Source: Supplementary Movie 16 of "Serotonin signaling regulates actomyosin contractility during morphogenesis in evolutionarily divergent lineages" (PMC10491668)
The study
The authors alter serotonin receptors in living Drosophila embryos and film the ectoderm during germ-band extension (axis extension), when this epithelium narrows along the dorsal-ventral axis and lengthens along the anterior-posterior axis.

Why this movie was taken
It compares loss of two serotonin receptors, 5HT2A and 5HT2B, singly and together. Four rows, top to bottom: control (water-injected), 5HT2B dsRNA (knock-down by injection), 5HT2A -/- (null mutant, water-injected), and 5HT2A -/- injected with 5HT2B dsRNA. Left column: sqh::mCherry, the tagged Myosin II regulatory light chain. Right column: Ecad::GFP, tagged E-cadherin, which outlines cell-cell junctions. Both are shown in grey. In this paper vertical junctions are the dorsal-ventral-oriented ones. Live spinning-disk imaging with a 100x objective; probably a maximum projection of about 10 apical planes 0.5 µm apart, one frame every 15 s, as for the sister movies. The printed clock (min:sec) runs from 00:00 to 20:00. Scale bar 10 µm.

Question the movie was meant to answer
How do the level and distribution of Myosin II, at junctions and over the apical cell surface, compare between the four conditions over time?

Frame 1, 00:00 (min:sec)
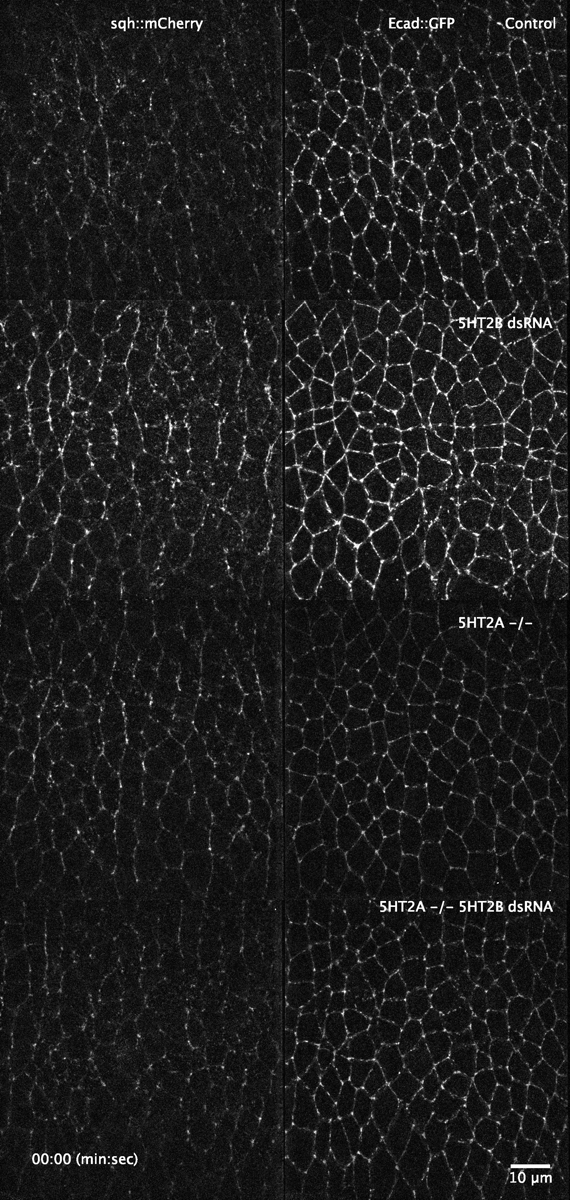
The ventrolateral ectoderm is a sheet of epithelial cells joined by E-cadherin junctions, and Myosin II motors pull on cortical actin to remodel those contacts. In this tissue, Myosin II is known to be enriched on vertical junctions and to pulse across the medial apical cortex. Together these pools shrink vertical junctions, and new anterior-posterior contacts then grow, so cells intercalate and the germ band lengthens. GPCR signalling through G proteins, Rho1 and Rok activates the motor (PMC6258672). The experiment asks how 5HT2A and 5HT2B, alone and together, set Myosin II level and placement.

At time zero, all four epithelia are intact, and extension is probably just beginning. Control cells carry sparse Myosin II, as puncta over their apices and short stretches of junction. The 5HT2B-depleted cells already recruit far more, forming vertical lines that span several cells, so planar polarity persists without normal 5HT2B levels. Their E-cadherin is continuous on most contacts but broken into puncta in one patch, next to a band of small, aligned cells that may lie near the ventral midline. 5HT2A mutant cells show thinner, moderate vertical enrichment, about as strong as control, and doubly depleted cells show little Myosin II. E-cadherin also varies between embryos, so expression, staging or focal differences could contribute; the time course matters more than this snapshot.

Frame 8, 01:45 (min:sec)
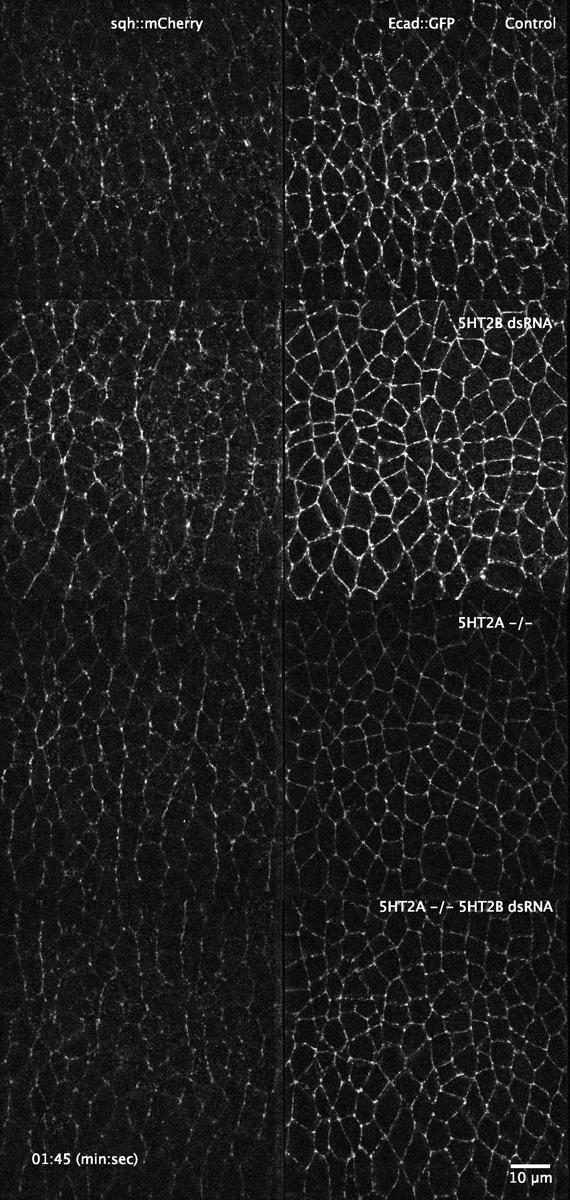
Myosin II is organising along vertical junctions, and the ranking of the four epithelia is holding. In 5HT2A mutant cells, short stretches have joined into thinner but more continuous dorsal-ventral lines crossing several cells, so planar polarity is being established without this receptor. Doubly depleted cells show the same orientation faintly, which suggests that the polarity cue still works while motor recruitment stays low. Control cells gain a few clearer vertical segments among scattered apical puncta.

The 5HT2B-depleted cells still carry the most Myosin II, but its placement shifts: vertical lines are reinforced in some cells, while others have a speckled medial apex. Such turnover within two minutes fits the pulsed assembly known from this tissue, where Rho1 and Rok activate the motor and medial pools can flow toward junctions; neither is shown directly here. Their E-cadherin contacts shift and change shape without parting, so higher Myosin II has not broken adhesion. Extension has begun in all four epithelia: neighbouring cells spread apart along the anterior-posterior axis by roughly 1.5 to 4% per minute and draw together along the dorsal-ventral axis, fastest along the anterior-posterior axis where 5HT2B is depleted.

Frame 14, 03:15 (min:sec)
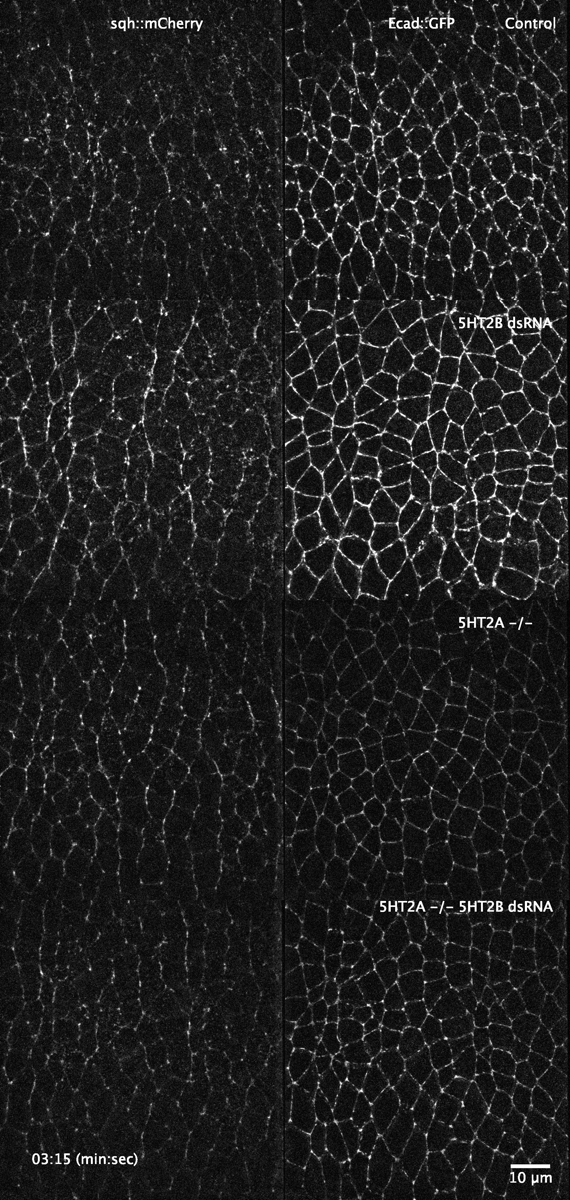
Myosin II is consolidating into supracellular cables where 5HT2B is depleted. Some vertical junctions there now join end to end into strong lines several cells long, while neighbouring apices keep a speckled medial pool. Both pools therefore stay loaded, and the extra motor still respects planar polarity. Cables like these probably pull linked vertical junctions together: near the aligned small cells, several E-cadherin contacts now converge on a common point, resembling a rosette, although I cannot yet see it resolve into new anterior-posterior contacts.

Control cells remain pulsatile, with medial puncta clustering in some apices, and individual vertical segments come and go. Averaged over the sheet, however, their vertical junctions keep gaining motor, so recruitment is building slowly beneath the local turnover. 5HT2A mutant cells keep thin, continuous vertical lines with little medial Myosin II. Doubly depleted cells show slightly clearer lines and a few apical puncta but stay well below 5HT2B depletion alone. This fits the high Myosin II requiring 5HT2A, though one embryo per condition cannot establish it.

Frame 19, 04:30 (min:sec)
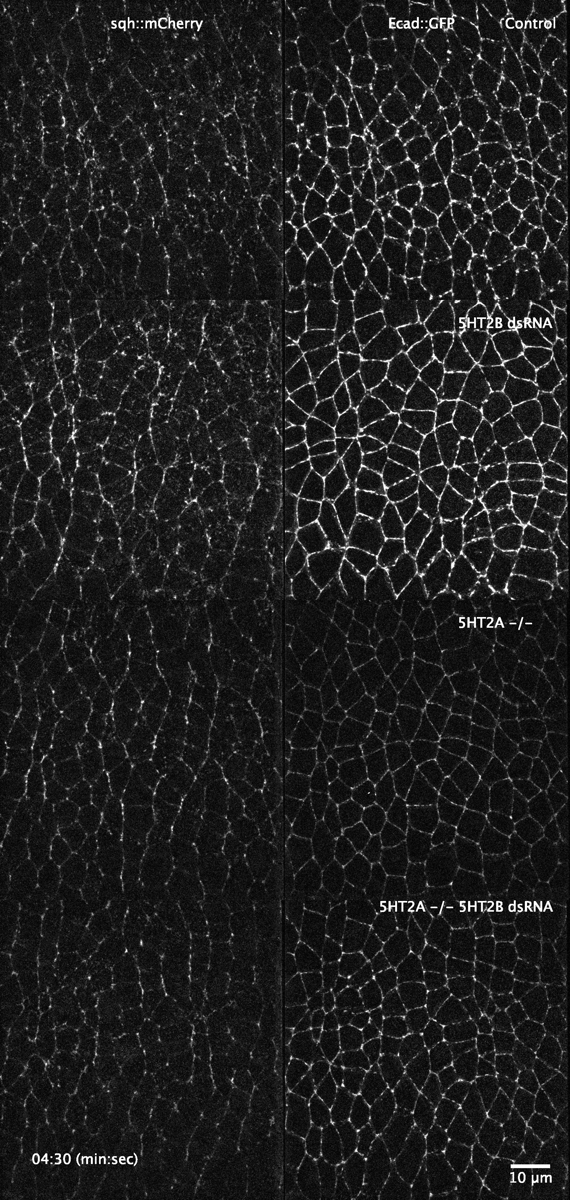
Myosin II is redistributing faster than its planar-polarised pattern is changing. In 5HT2B-depleted cells, some strong dorsal-ventral cables have broken into shorter, beaded stretches, while the cable on the opposite side from the small aligned cells stays loaded and speckled Myosin II spreads over more apices. Average junctional Myosin II hardly changes, so the cables I described as consolidating are dynamic locally, probably because contractile pulses and junction remodelling keep moving motor between medial and junctional pools. The E-cadherin contacts near the small cells still converge tightly. Elsewhere in this tissue, cells are beginning to exchange neighbours: in one four-cell group the vertical contact has shrunk to a point and a short anterior-posterior contact opens in its place.

5HT2A mutant cells reinforce their vertical lines with still little medial Myosin II, so junctional recruitment is progressing without this receptor. Doubly depleted cells also gain a few clearer vertical segments, though they remain weak, and a few of their cells exchange neighbours too. Control cells add modest vertical enrichment among widespread puncta, continuing their slow rise.

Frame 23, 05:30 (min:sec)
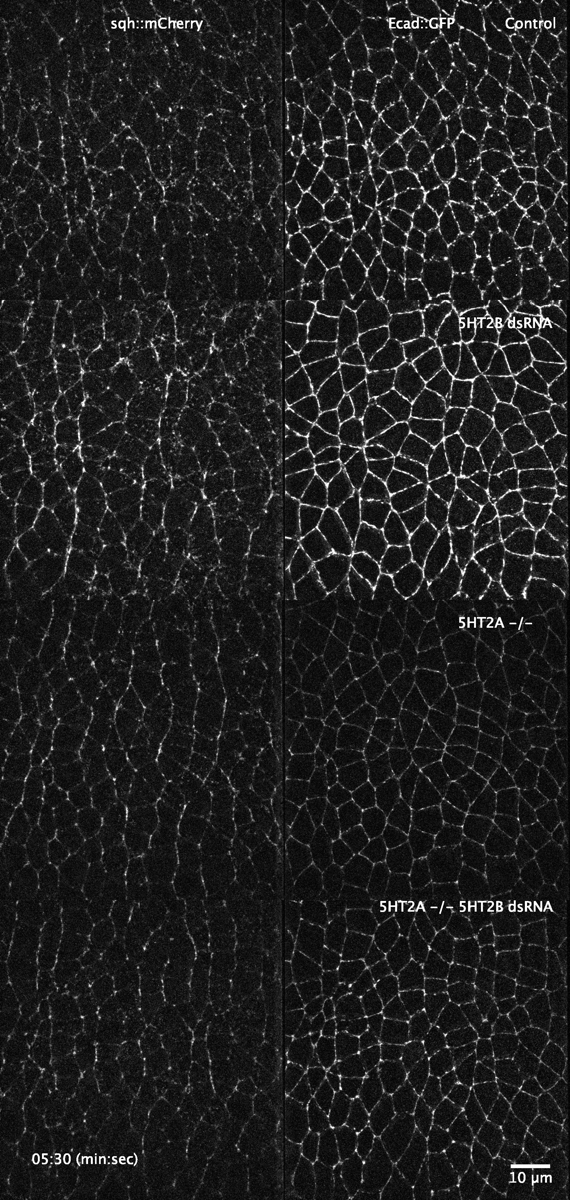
Myosin II keeps cycling between medial and junctional sites in 5HT2B-depleted cells, without losing its dorsal-ventral bias. Beaded motor along a central run of vertical junctions becomes more continuous again, while several nearby apices carry clustered medial foci. The earlier breakup was therefore probably reversible redistribution, not lasting cable failure.

E-cadherin contacts shift and shorten around these cells. Several still meet at shared vertices, but elsewhere two more groups of four cells complete an exchange: a vertical contact vanishes and a new anterior-posterior contact grows between the cells above and below it. High Myosin II therefore accompanies productive intercalation here. Interrupted E-cadherin near the small aligned cells becomes easier to trace as contacts, which suggests local rearrangement or a focal change rather than sustained loss of adhesion.

5HT2A mutant cells retain thin vertical lines that strengthen slightly. Doubly depleted cells hold sparse vertical segments, and control cells keep fluctuating puncta while their junctional enrichment creeps up.

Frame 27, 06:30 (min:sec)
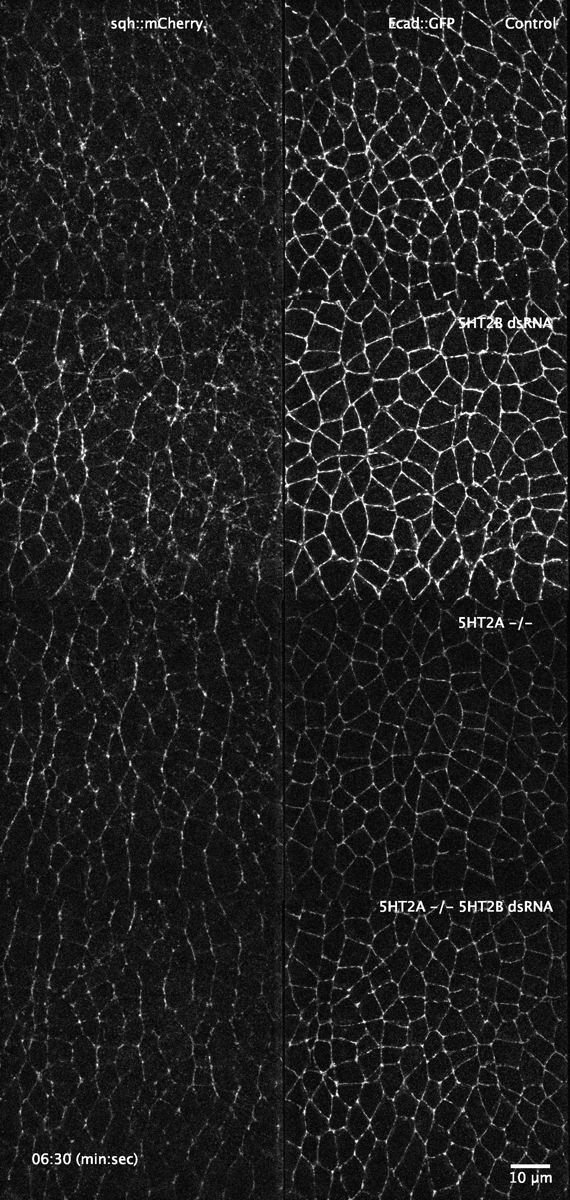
Junctional Myosin II is still rising in both epithelia that lack 5HT2A, while 5HT2B-depleted cells add motor over their medial apices. In 5HT2A mutant cells, dorsal-ventral lines become clearer and longer with little medial signal. Doubly depleted cells join sparse segments into fainter multicellular lines, showing that polarised recruitment can progress, weakly, with both receptors reduced.

In 5HT2B-depleted cells, some long cables give way to shorter segments as clustered and speckled Myosin II spreads across many apices, yet average junctional Myosin II does not fall; the medial gain is an addition rather than a transfer. Near the small aligned cells, E-cadherin contacts become crowded and wavy around shrinking apices, probably because medial contractility draws contacts inward faster than they straighten; tilt or focus could contribute. Several contacts still converge on shared vertices, while two further four-cell groups open a new anterior-posterior contact.

Control cells exchange some earlier vertical segments for others amid apical puncta, but their vertical junctions carry more motor overall than a minute ago.

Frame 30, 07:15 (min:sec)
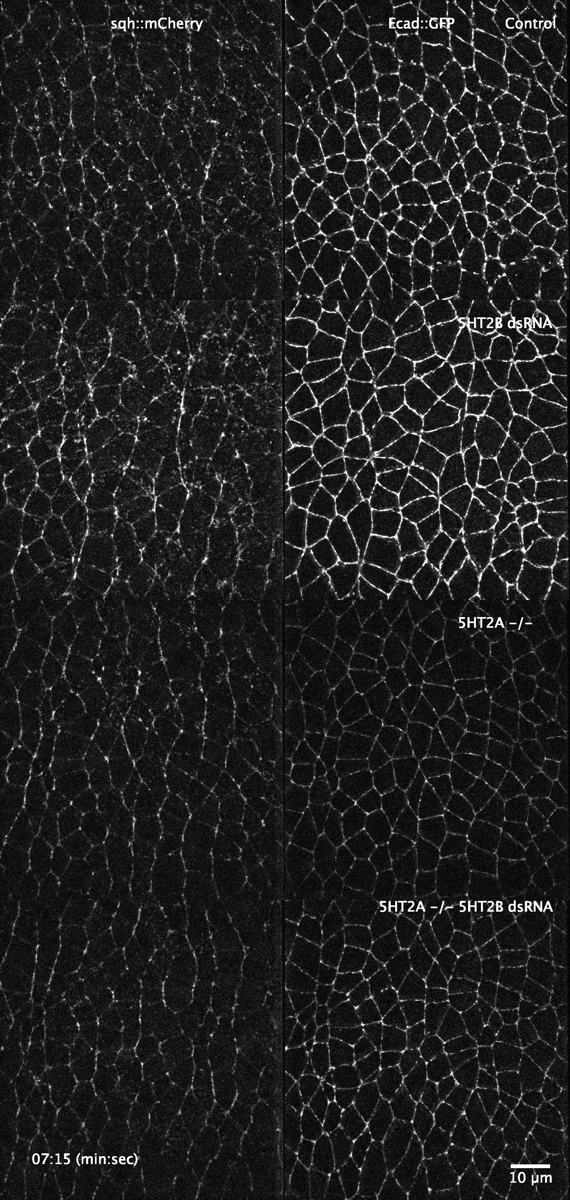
A medial Myosin II pulse passes through the 5HT2B-depleted tissue while motor also reloads a dorsal-ventral cable. Bright apical foci become nearly twice as extensive by 07:00 and have only begun to subside by 07:15, so neighbouring apices keep dense speckles. Over the same 45 s, motor scattered around one run of vertical junctions becomes a nearly continuous line several cells long. Near the small aligned cells, the wavy E-cadherin contacts pull straighter, and one small apex is now ringed by neighbours with contacts radiating from it. The crumpling was therefore short-lived, as expected if a contractile pulse slackened those junctions and tension then returned, though a focal change could contribute.

Contacts beside this region still converge on a shared vertex, so the rosette-like arrangement outlasts the Myosin II fluctuations. Other groups do resolve, with two new anterior-posterior contacts forming elsewhere in this tissue and the first clear ones in control.

5HT2A mutant cells keep their vertical lines, but these look more beaded, with a few medial puncta appearing locally. Doubly depleted cells hold faint lines with almost no medial pool. Control cells strengthen a few vertical segments among puncta.

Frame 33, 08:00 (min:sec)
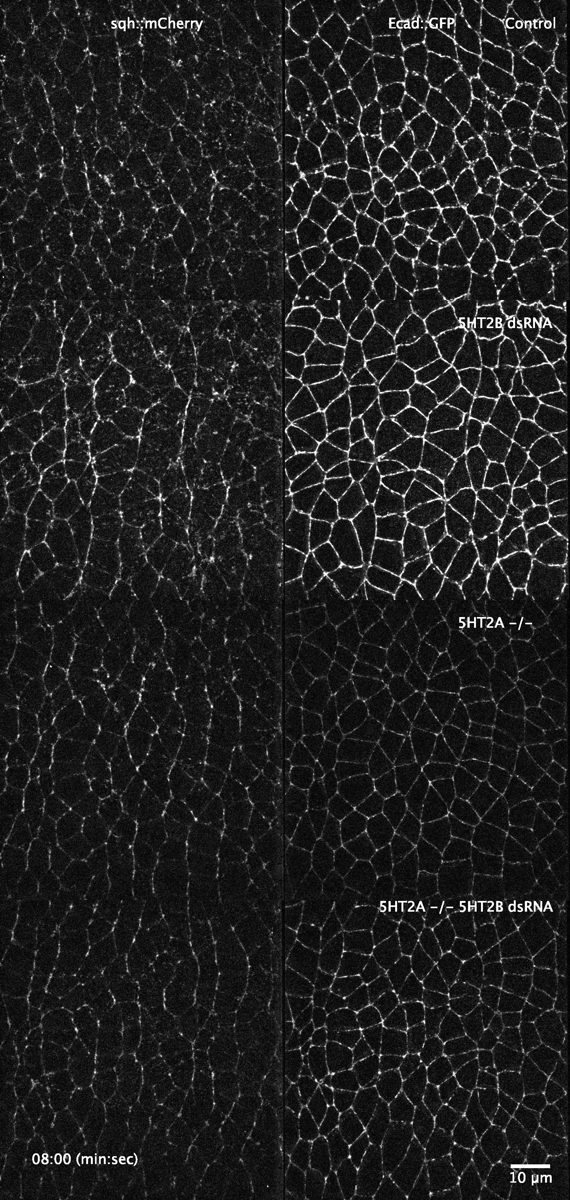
The medial Myosin II pulse fades from the 5HT2B-depleted apices while dorsal-ventral junctions stay loaded. Over 45 s the dense apical speckle thins by about a third and average vertical-junction Myosin II is unchanged, so medial motor probably disassembles where it is rather than moving onto junctions. The cable that had just reloaded loses a little continuity but remains the strongest line in the middle of the tissue, as do cables nearer the anterior-posterior edge of the field. Myosin II also gathers into a compact focus that coincides with the rosette-like E-cadherin vertex. Motor is therefore probably pulling where several contracted junctions meet, which could hold the vertex together. Away from that vertex, at least three four-cell groups replace a vertical contact with an anterior-posterior one, the busiest spell of exchange so far in this tissue.

Elsewhere in this epithelium, a small, narrow apex shrinks until its neighbours' E-cadherin contacts nearly meet. That suggests local apical constriction or junction shortening, although a focal shift could exaggerate it.

5HT2A mutant cells maintain thin vertical lines and a local patch of medial puncta. Doubly depleted cells remain polarised but weak, and control cells show only modest turnover, so the differences between conditions persist.

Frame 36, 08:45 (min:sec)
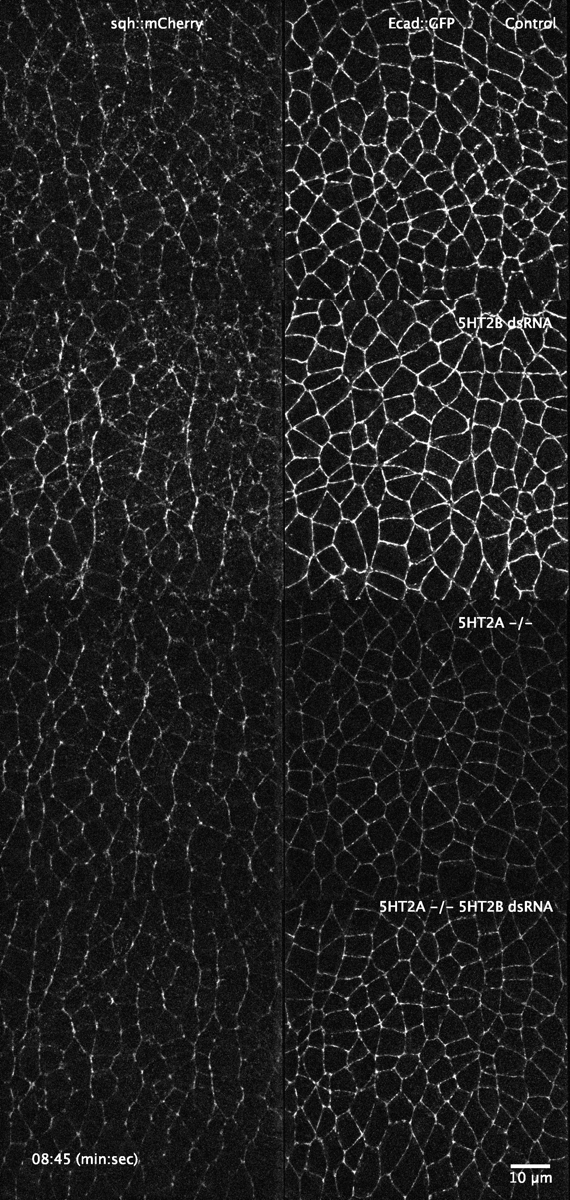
Myosin II in the 5HT2B-depleted cells is redistributing again, and the compact focus at the rosette-like vertex disperses over 45 s. The E-cadherin contacts there still converge, so a strong local Myosin II cluster is not needed at every moment to keep them together. That weakens my suggestion that the focus was holding the vertex; it was probably one contractile pulse. One further four-cell group in this tissue opens an anterior-posterior contact, so intercalation proceeds around the vertex that does not resolve.

Some cables in this epithelium become more beaded, while the dorsal-ventral line in the middle of the tissue, the one that formed by 07:15, stays loaded beside a speckled medial apex. It moves with the cells it joins, so it is a lasting supracellular structure rather than a passing alignment. E-cadherin contacts bend and shift gradually but remain connected.

Control cells also change shape and position as the sheet extends, and their vertical junctions keep gaining motor. 5HT2A mutant cells retain a bright vertical segment near their local patch of puncta, and doubly depleted cells keep thin, weak lines. Cells exchange neighbours in these epithelia too, so planar polarity and intercalation persist in both.

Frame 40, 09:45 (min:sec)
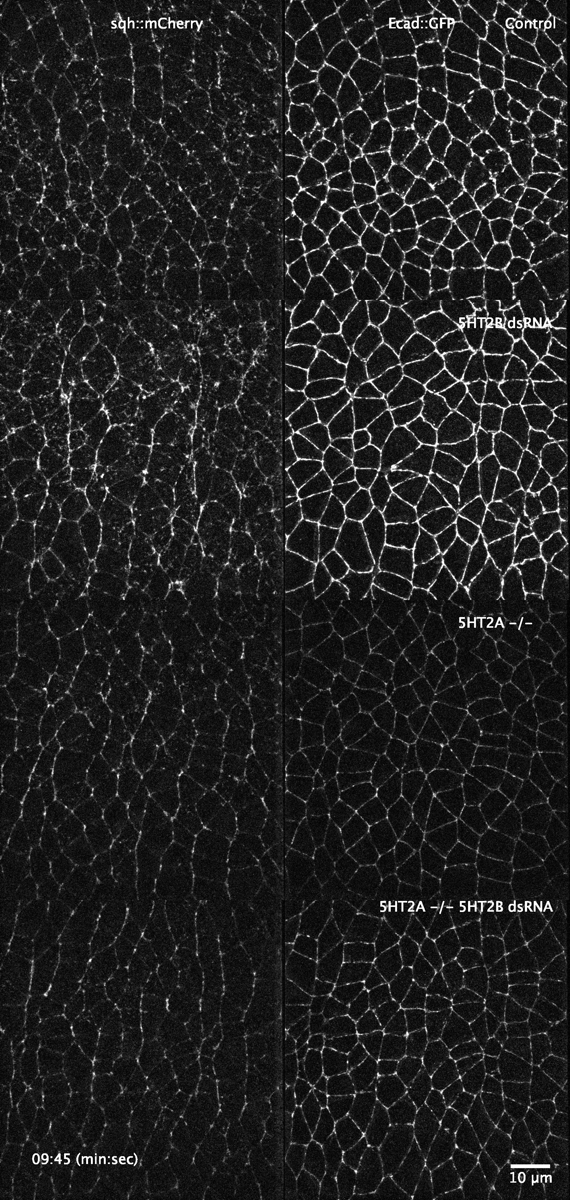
A strong medial Myosin II pulse sweeps through the middle of the 5HT2B-depleted tissue. Clustered motor builds over several neighbouring apices by 09:15, then partly breaks into smaller foci by 09:45. In the same region, E-cadherin contacts around one or two cells buckle into wavy outlines as the pulse peaks and have only partly straightened by the end. Medial actomyosin is probably drawing these apices inward faster than their junctions shorten, the mechanism I proposed for the earlier crumpling; here the matching place and timing support it, and focus alone is a weaker explanation. Dorsal-ventral cables flank the pulse, so planar polarity survives the surge.

In 5HT2A mutant cells, the bright segment and local puncta fade, leaving thin vertical lines; that medial patch was transient. Doubly depleted cells align their faint segments into longer parallel lines with almost no medial pool. Control cells show scattered apical puncta and modest turnover. Neither 5HT2A-deficient epithelium produces a comparable pulse, consistent with the medial surge requiring 5HT2A.

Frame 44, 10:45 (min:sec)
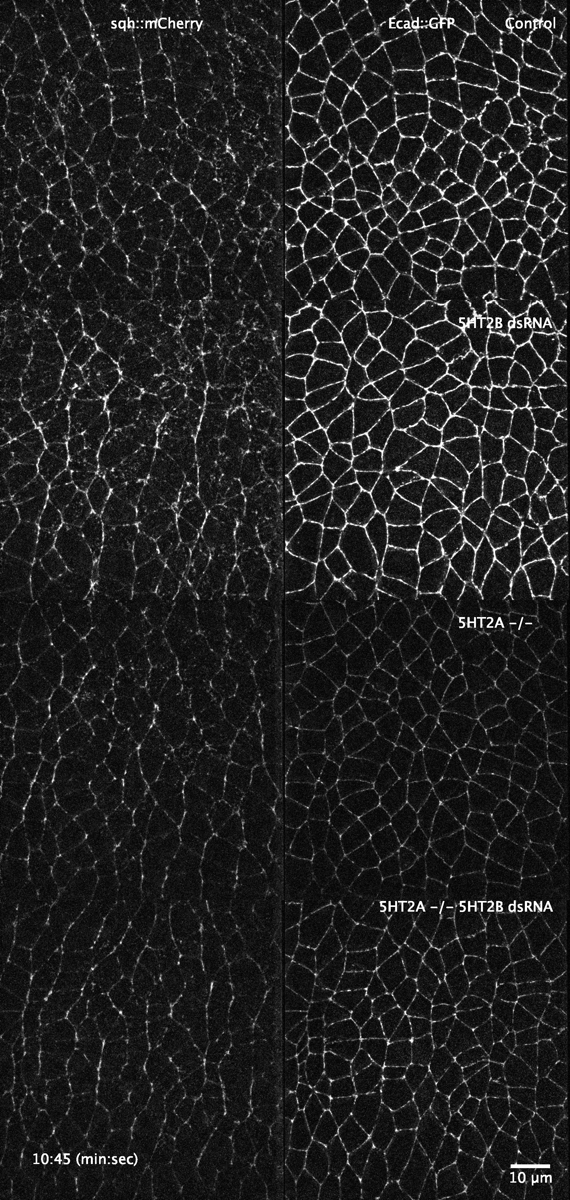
Medial Myosin II in the 5HT2B-depleted cells drops sharply and then returns. The clustered foci across the middle apices thin by 10:00, but apical speckle is back to its 09:45 extent by 10:45, with one group of neighbouring apices especially loaded. Several dorsal-ventral junctions carry smoother, more continuous Myosin II lines meanwhile, although their average load barely changes. The pulse therefore did not empty into the junctions; local disassembly and reassembly over the apex fits better, with any flow between pools too small to see here.

E-cadherin contacts that buckled during the surge become straighter, while contacts nearby turn wavy. Contractile stress is therefore probably passing between neighbouring apices rather than relaxing everywhere at once. The sheet stays connected. The main converging vertices persist, but another four-cell group in this tissue resolves into an anterior-posterior contact.

Control cells gather modest medial puncta in a few apices, so pulsing is not unique to 5HT2B depletion. 5HT2A mutant cells regain a brighter focus on one vertical junction, and doubly depleted cells keep weak parallel lines; neither builds a broad medial pool. Both control and 5HT2A mutant cells also complete neighbour exchanges.

